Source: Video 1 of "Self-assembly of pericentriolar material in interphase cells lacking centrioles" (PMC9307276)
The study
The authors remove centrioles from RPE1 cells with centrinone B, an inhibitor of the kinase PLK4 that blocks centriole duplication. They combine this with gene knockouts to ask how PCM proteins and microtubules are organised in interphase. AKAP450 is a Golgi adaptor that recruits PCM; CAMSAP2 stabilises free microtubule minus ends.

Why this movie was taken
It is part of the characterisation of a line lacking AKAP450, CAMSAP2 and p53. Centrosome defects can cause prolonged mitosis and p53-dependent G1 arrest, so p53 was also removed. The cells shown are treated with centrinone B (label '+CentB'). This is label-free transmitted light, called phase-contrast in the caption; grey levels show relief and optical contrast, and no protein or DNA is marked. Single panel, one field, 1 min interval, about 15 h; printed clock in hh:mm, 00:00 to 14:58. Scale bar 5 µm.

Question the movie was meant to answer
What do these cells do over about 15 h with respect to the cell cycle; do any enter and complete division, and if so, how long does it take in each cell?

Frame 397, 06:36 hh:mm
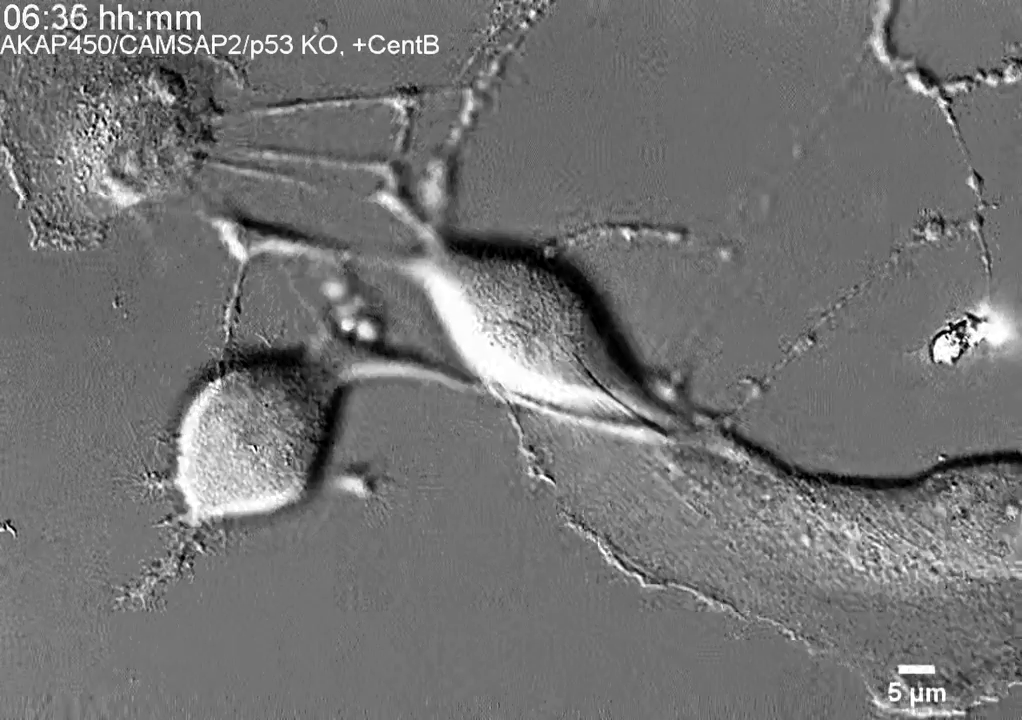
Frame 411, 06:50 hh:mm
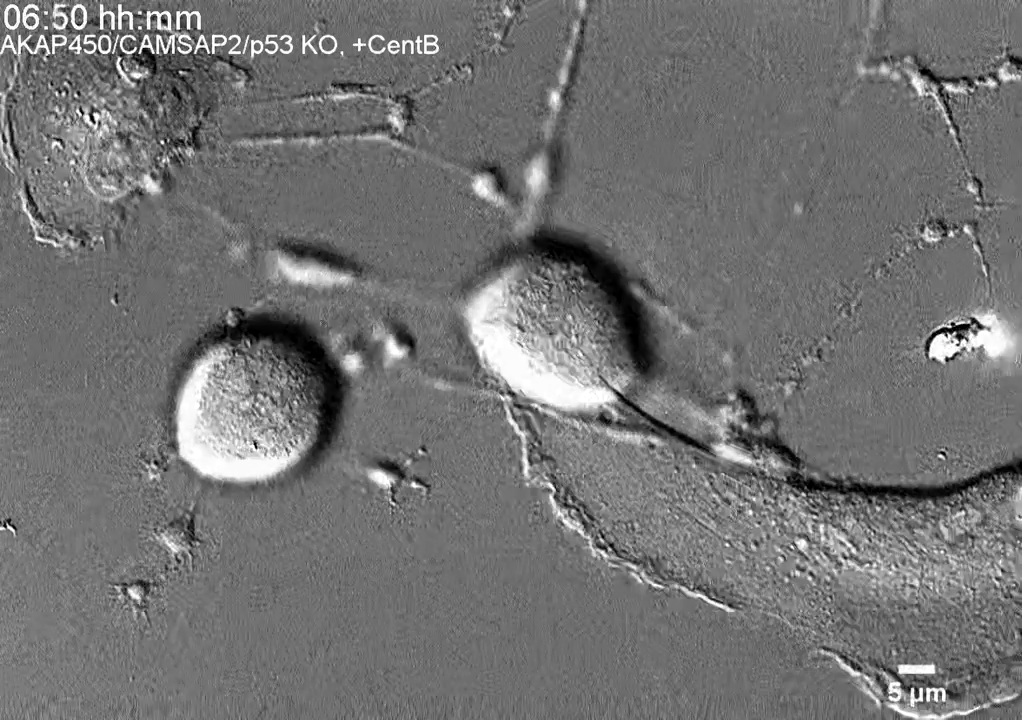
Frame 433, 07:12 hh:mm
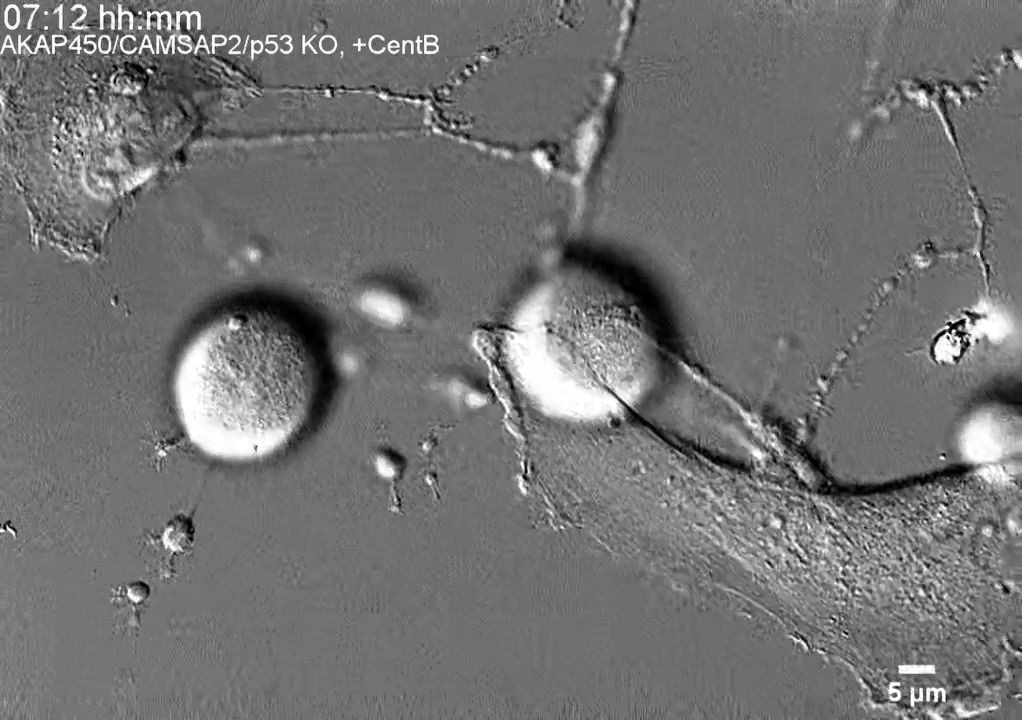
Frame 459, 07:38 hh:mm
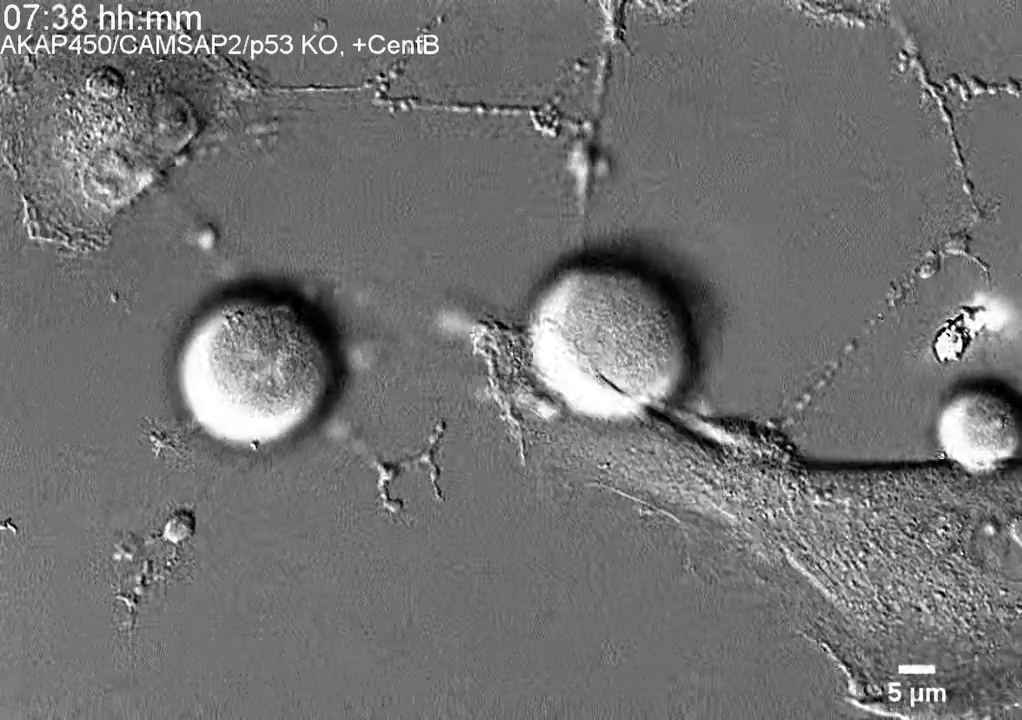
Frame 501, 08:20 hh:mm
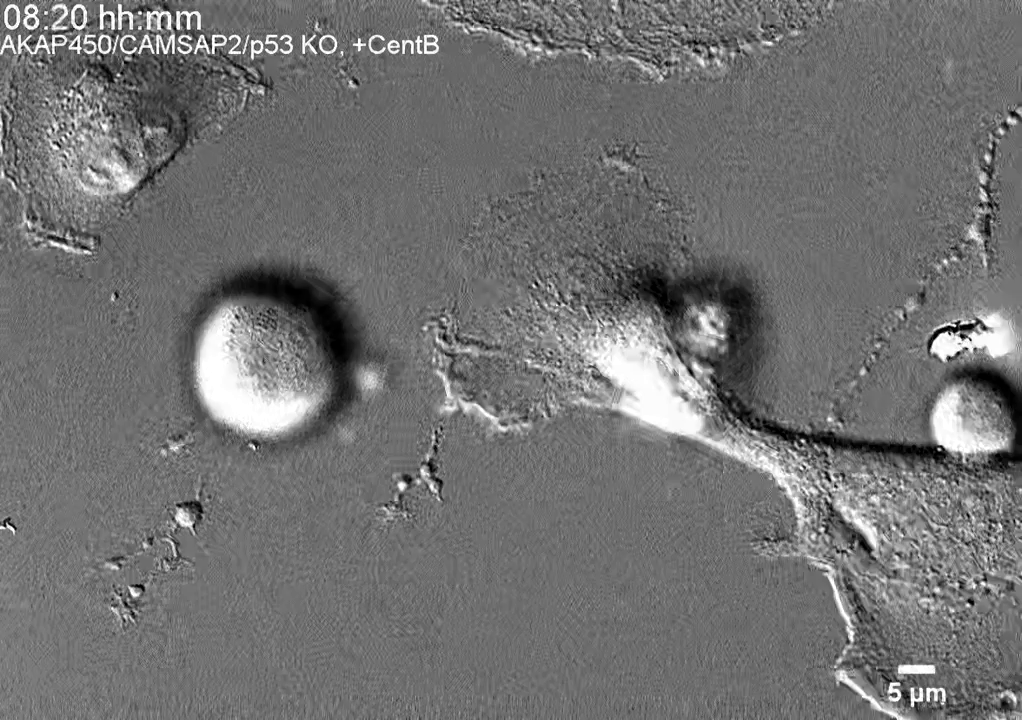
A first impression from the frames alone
Retained adhesion tethers go with the short mitosis, lost tethers with the four-hour one. Seen: both cells round within minutes of each other. The central cell keeps an upper tether and a strand to the lower-right junction until about 07:40 and leaves the rounded state after about 65-75 min in a roughly two-bodied form. The lower-left cell has lost nearly all visible attachments by 06:50, is later displaced passively, and exits only after about 230-250 min with several clefts. Known: retraction fibres and residual adhesion influence spindle positioning, cytokinesis and respreading. Inference: remaining anchorage, and not only centriole or PCM number, could set how quickly an acentriolar spindle becomes bipolar. With two cells this is only a correlation. It is also confounded by unknown centriole content and ploidy.

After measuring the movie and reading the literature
Fast and slow division, tether link untested
Two neighbouring cells without centrioles stayed round for about one and about four hours, and the fast one kept thicker attachment strands, but with one cell of each kind the movie cannot say whether strands matter and the time difference is already in the paper.

The decisive tests cannot be run on this movie: there is one fast and one slow cell, no spindle, DNA or centriole marker, and no other mitotic movie. So the cause of the difference is untested.

What is seen. Two neighbouring RPE1 cells lacking AKAP450, CAMSAP2 and p53, in centrinone B, round up together. Correlating each with its own round-phase image shows the central cell leaving at 07:42-07:46 and the lower-left cell at 10:34-10:36, about 55-75 and 235-245 min of rounding. The central cell makes two bodies; the lower-left makes four lobes, then many. This fits bipolar and multipolar exits, but polarity is inferred.

The tether contrast is partly real. The central cell keeps an upper strand and a lower-right strap to about 07:40. The upper strand, however, already hangs from the retracting upper neighbour at 05:14-05:32, so it is not simply the cell's own retained adhesion. The lower-left cell loses its thick links at 06:36-06:50, as reported, but a thin strand to its footprint is visible to about 07:12. Measured against an empty sector, that strand falls from 14-20 noise units at first to 5.4-5.9 at 07:40-07:44 (empty 2.5-2.7), and is at background from 07:56 to 08:28; a taut strand is seen at 08:32-08:48. This result mostly favours the first reader: the slow cell really was poorly attached, though not completely from 06:50. The tethered cell also moved more between 07:00 and 07:40, 7.7 versus 2.9 um, but a tether can pull, so this decides nothing.

Why the link is not needed. The source paper marks these same two cells as having different mitosis duration and plots 36 cells from roughly 55 to 400 min. Both lie within that spread. Centrosome loss prolongs mitosis through the spindle checkpoint in p53-null RPE1. Chance assembly of a bipolar or multipolar spindle, with unknown centriole or chromosome content, is the simplest account, at about 75%. It does not exclude a tether contribution.

The general idea is also in print: sparse, unstable retraction fibres go with spindle defects and prolonged checkpoint activity, and retraction-fibre adhesion supports bipolarity, in cells with centrosomes. What remains new is only whether this holds without centrioles. One pair of cells cannot answer it, and the only further rounding cell here is censored at about an hour. Duration contrast: confirmed and already published. Tether cause: cannot tell.

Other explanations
1. Retained anchorage speeds bipolar spindle formation (first reader), about 8% as main cause. For: 1 of 1 fast cell kept thick links to its exit; 1 of 1 slow cell lost its thick links at rounding and its footprint strand falls to background by 07:56. Adhesion matters for spindle bipolarity and checkpoint duration in centriolar cells. Against: a weak footprint strand remains at 07:40-07:44 and a taut one is seen at 08:32-08:48 in the slow cell without quick exit; the central upper tether is partly a neighbour's.
2. Reverse direction: a long arrest gives time for fibres to fail and for displacement, about 30% as a contributor. For: the footprint strand fades gradually over an hour and most drift is after 08:50. Against: the thick links break at rounding, before durations diverge.
3. Residual centriole or different ploidy, about 40% as a contributor (compatible with the best account). For: mixed centriole or chromosome content is plausible, and multi-lobed exit fits extra chromosomes (established knowledge). Against: no measurement here addresses it.
4. Neighbour contact helps the central cell, about 8%. For: it sits on a spread neighbour. Against: the slow cell is overlapped by a spread neighbour from about 09:10 and still takes over 80 min.

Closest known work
PMC9307276 (source, opened): same two cells and the duration contrast; no tethers.
Nearest for the idea, PMC9106588 (passages opened): unstable kindlin gives sparse, unstable retraction fibres, spindle defects and prolonged checkpoint activation. Same: poor retraction-fibre anchorage goes with longer mitotic checkpoint. Differs: fibroblasts with centrosomes, genetic manipulation.
PMC12121739 (passages opened): Myo10 and retraction-fibre adhesion support spindle bipolarity and centrosome clustering in HeLa, less in MDA-MB-231; centrosomes present.
PMC11296703 (passages opened): checkpoint-dependent long mitosis in acentrosomal p53-null RPE1; no tether analysis.
PMC11717264 (passages opened): CAMSAP2 loss alone delays mitosis in Caco-2.
PMC7614879 (passages opened): retraction-fibre severing alters orientation and respreading; no duration effect in the retrieved passages.
PMC7521479 (abstract only): fibres and spindle orientation.
Left as new: only the untested question of whether this applies without centrioles.

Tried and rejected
My own earlier argument that the slow cell was plainly still tethered when the fast one divided was weakened by a check: the strand is only weakly above background at 07:40-07:44 and at background from 07:56 to 08:28. It is kept only as a weak point. Displacement as an anchorage test was dropped, because a tether can pull a cell and the central cell was still finishing rounding. Strand counting around the central cell failed because it overlies a textured neighbour. The left-patch contrast is contaminated by rim and halo. Interior bands could not be read as chromosome plates. Automatic radii (55 and 89 px) were unreliable, so no size or ploidy estimate. The right-edge sphere is cut by the field. Nuclei in the later cluster could not be assigned to the lower-left cell.

